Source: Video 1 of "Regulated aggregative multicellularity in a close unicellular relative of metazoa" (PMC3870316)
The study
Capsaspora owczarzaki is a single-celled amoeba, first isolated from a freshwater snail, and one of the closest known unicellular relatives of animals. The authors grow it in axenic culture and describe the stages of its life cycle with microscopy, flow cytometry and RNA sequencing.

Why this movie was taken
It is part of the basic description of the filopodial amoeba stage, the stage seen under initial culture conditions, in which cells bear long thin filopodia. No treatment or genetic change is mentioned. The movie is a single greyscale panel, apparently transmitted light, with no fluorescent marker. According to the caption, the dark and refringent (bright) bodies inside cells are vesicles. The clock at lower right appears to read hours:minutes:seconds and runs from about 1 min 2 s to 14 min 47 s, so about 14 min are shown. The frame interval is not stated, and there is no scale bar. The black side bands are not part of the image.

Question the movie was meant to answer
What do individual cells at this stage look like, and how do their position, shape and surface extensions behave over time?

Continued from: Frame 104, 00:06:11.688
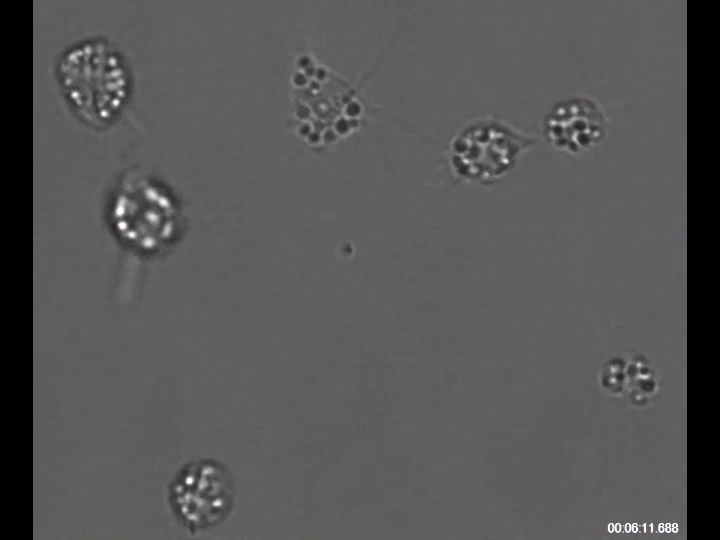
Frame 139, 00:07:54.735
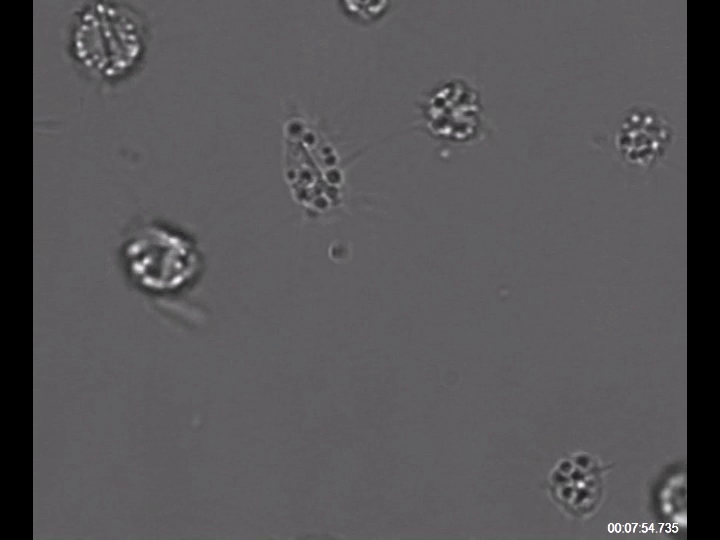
The spread amoeba reverses course, showing that crawling direction is not fixed. For about 40 s it mainly reshapes in place, then approaches the speck in two short advances separated by a pause of about 30 s, changing from a tapering wedge to a narrow, drawn-out form and ending roughly 60% of its own length closer, filopodia still radiating. Changing which grips hold and which release could redirect actomyosin pulling this way.

The lower right-hand cell travels about two cell widths, mostly after faint filopodia had extended in that direction, which fits pulling on forward anchors. Its vesicles now form one group, so the two clusters were no sign of division. A straight streak crosses the spread amoeba too, probably an overlying filopodium or fold.

The neighbour pair separates: their thread first lengthens, then is lost from view. The nearer cell approaches the spread amoeba and backs away, a thread still spanning much of that gap, so such contacts look temporary and exchangeable; a straight process at its flank meanwhile swings beneath it. The stout projections swing sideways as their cell shifts, again suggesting turning. The lowest cell leaves, and others enter at the top and lower right.

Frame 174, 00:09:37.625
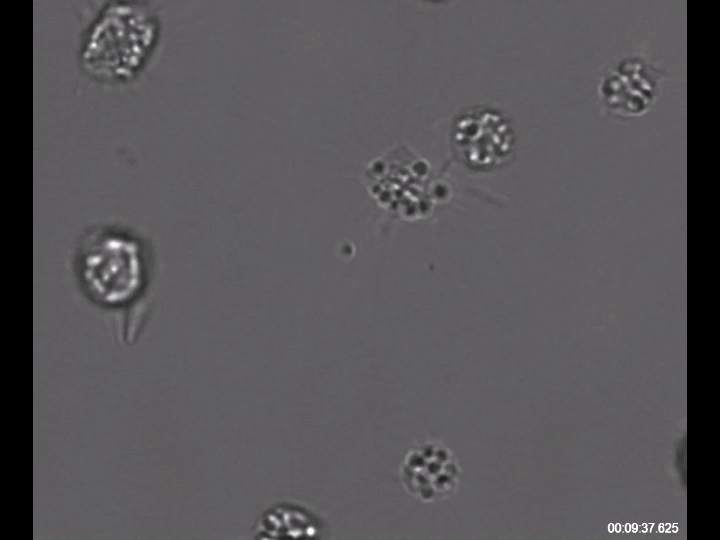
The spread amoeba turns again, now crawling about a cell length toward its nearer neighbour and away from the speck, so its reversal was not sustained. It first widens in place for about 30 s, then rounds up as it advances, vesicles collecting on the side facing the neighbour. It nearly touches that cell, which had drawn off by about a third of its width early on and then hardly moved, and ends as a star with a thin process in the remaining gap. This again fits gripping and pulling, perhaps partly on the neighbour itself, though chance approach remains possible.

The lower right-hand cell crawls steadily by over two cell widths while staying compact, so travel does not require the cycle of wide spreading and contraction.

The stout projections now taper to a single sharp tip while the end nearer the cell stays blurred, as one stiff rod tilted through the focal plane would look. The tip shifts less than its cell, which moves outward and pivots past it, so the far end may drag on or rest against the surface; filopodia bundled to one point could look similar. The right-edge cell approaches, then retreats, showing how independently these cells steer.

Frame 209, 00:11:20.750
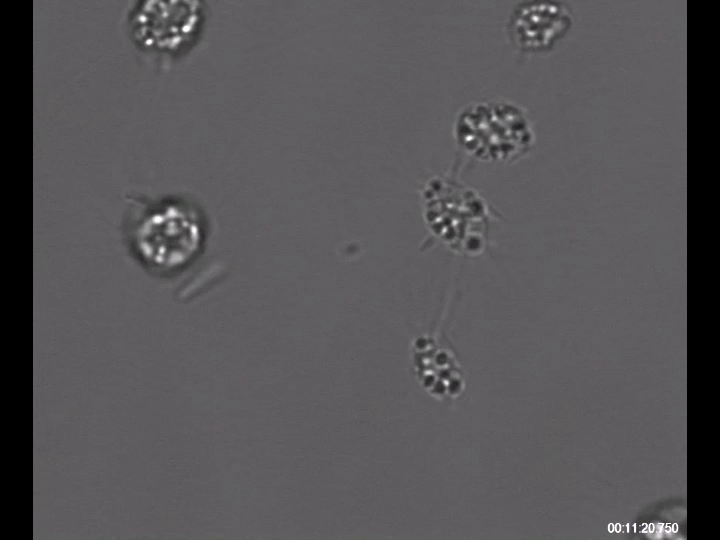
The spread amoeba slides around its neighbour instead of simply leaving it, then becomes the middle of a thread-linked row of three cells. Over about 70 s it moves nearly a cell width, swinging about the neighbour's flank, and its margin comes close against that cell near 10:18 to 10:28. The gap then opens with a thread across it, and the amoeba rounds up, edges back and re-spreads, while the neighbour barely travels but widens into an oval. A maintained filopodial grip could hold it at that distance, though an independent path is possible. Meanwhile the compact lower cell closes in by about one and a half widths, fastest in the first 50 s. From about 10:39 faint threads show between them, and the lower cell narrows into a teardrop along a clearer one. That elongation suggests a filopodial bridge under tension, but most of the approach came before any bridge was clear, so pulling need not have started it.

The cell with stout projections advances nearly a cell width, briefly bulging on the opposite side. The projections end as a straight band alongside it with no visible root, so an adhering object is likelier than filopodia. A small rod also ends at this cell's margin, perhaps drawn in by an unseen filopodium.

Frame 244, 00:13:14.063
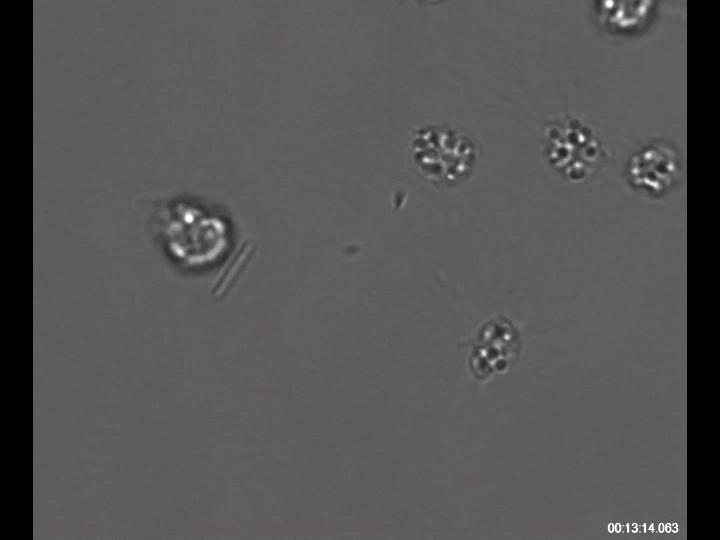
The spread amoeba exchanges neighbours, crawling about two cell widths across the face of one and on to another. It first elongates with threads on both sides, then by about 12:22 the bridge to the lower cell is no longer clear, after that cell had tapered along it and then rounded up. Against the first neighbour by about 12:33, with a thread toward the upper-right cell, it leaves as that cell approaches; the two nearly touch near 12:53, then part. The amoeba ends rounded, with filopodia fanning from the side it left. Letting go of some grips while pulling on others, probably with actomyosin, would explain this, though the incoming cell's own crawling closed much of the gap.

The lower cell travels most in the last 40 s, after its bridge is lost, so it does not need that tether to move.

The straight paired band swings beside the left cell and travels with it but keeps its length and stiffness. This favours an adhering object over the filopodial bundle I proposed. A round body inside that cell's vesicle ring could be nucleus or vacuole.

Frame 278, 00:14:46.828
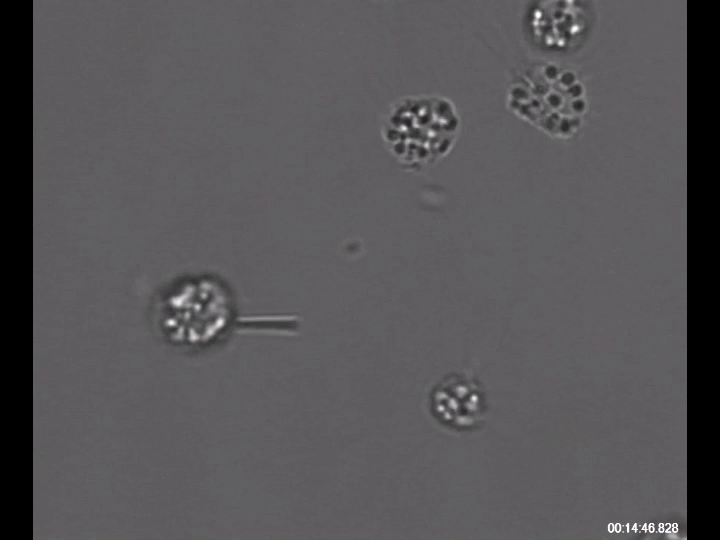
The amoeba that exchanged neighbours cycles from travel to spreading. It crawls nearly a cell width toward the top cell, mostly in the first 40 s, narrowing into two vesicle-filled lobes. It then broadens almost in place into a flat wedge, its vesicles separating into what looks like one layer, while the top cell moves in beside it. Its former partner leaves, with a straight, stiff-looking rod standing out from its margin. Lobes that merge again argue against division; actin-driven spreading between renewed grips is likely.

The lower cell moves about one width away from its earlier fan of filopodia, slowing and wavering midway, then rounds up.

The paired band swings from lying alongside the left cell to pointing straight out, attached at one end. It keeps its length and travels with the cell, supporting a stiff, adhering object, and the similar rod on the departing cell suggests that such objects stick to more than one amoeba. The left cell's round inner body is lost as its vesicles rearrange, so a nucleus or vacuole cannot be distinguished. Meanwhile the small rod tumbles freely, probably by Brownian motion, while the speck stays put.

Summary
Capsaspora amoebae at this stage move as separate, vesicle-packed cells that reshape and steer independently. The spread amoeba crawled away from its trailing thread from 1:02 to 1:53, mostly reshaped in place for about 50 s, then advanced over a cell width by 3:57. It stretched into a spindle by 4:59, drew in its rear and moved on by 5:20, then alternated opening and contraction until about 5:51, travelling in both phases, and stayed flattened at 6:12. It reversed by 7:55, turned again by 9:38, slid around a neighbour by 11:21 and met another by 13:14; the same cell was flat again at 14:47. Gripping through filopodia, contraction and release would explain this, probably powered by actin and myosin, but neither adhesion nor cytoskeleton was labelled. In other work, Capsaspora filopodia hold the body off the surface (PMC6001378), and filamentous actin gathers at the advancing edge and in stationary spots under moving cells (PMC9170242). Compact cells also travelled, some by over two cell widths, without wide spreading; drift or rolling may contribute to their movement. Threads linked cells only temporarily, and no lasting aggregate formed.

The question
The movie answers it partly. Cells have round to irregular bodies filled with vesicles and fine filopodia that can radiate in most directions, seen best at 5:30. Position changes over minutes, with frequent turns and pauses (2:14, 6:12, 7:23). Shape ranges from compact to flat: one cell is a triangle at 2:55, an oval at 5:20 and a thin sheet at 6:12, its vesicles redistributing each time. Extensions bend, stretch and bridge gaps, but growth and retraction are poorly resolved because focus and contrast change which filopodia show. Individual lifetimes, speeds in micrometres and the mechanism of movement remain unanswered.

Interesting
Temporary cell-cell threads: amoebae approached, were bridged and parted (4:17–4:59, 5:51–7:55, 10:39–12:22), and one tapered toward its partner at 6:12. Filopodia may sense or pull on neighbours; when Capsaspora is given aggregation-inducing lipids, filopodia that touch other cells appear to retract and pull the cells together (PMC13171883). I am fairly sure of contact, unsure of force. Cutting threads with a laser and watching for recoil would test tension; comparing approach rates with random tracks would test attraction.

Two ways of travelling: one cell cycled between flat and compact, while another stayed compact from 7:55 to 9:38. The flat cell also doubled back within minutes, although cells in another analysis mostly kept their direction (PMC12422584). This could reflect adhesion strength or physiological state. I am fairly sure of the difference, not its cause. Interference reflection imaging with labelled actin, on surfaces of different stickiness and with myosin inhibited, would test it.

A stiff paired band travelled with one cell from about 2:24, and by 14:47 it pointed straight out; a similar rod stood on another cell at 13:34. They may be captured debris, bacteria or cell-made structures such as broken filopodia; adhering objects seem likeliest. Actin and DNA stains, electron microscopy and added beads would distinguish these.

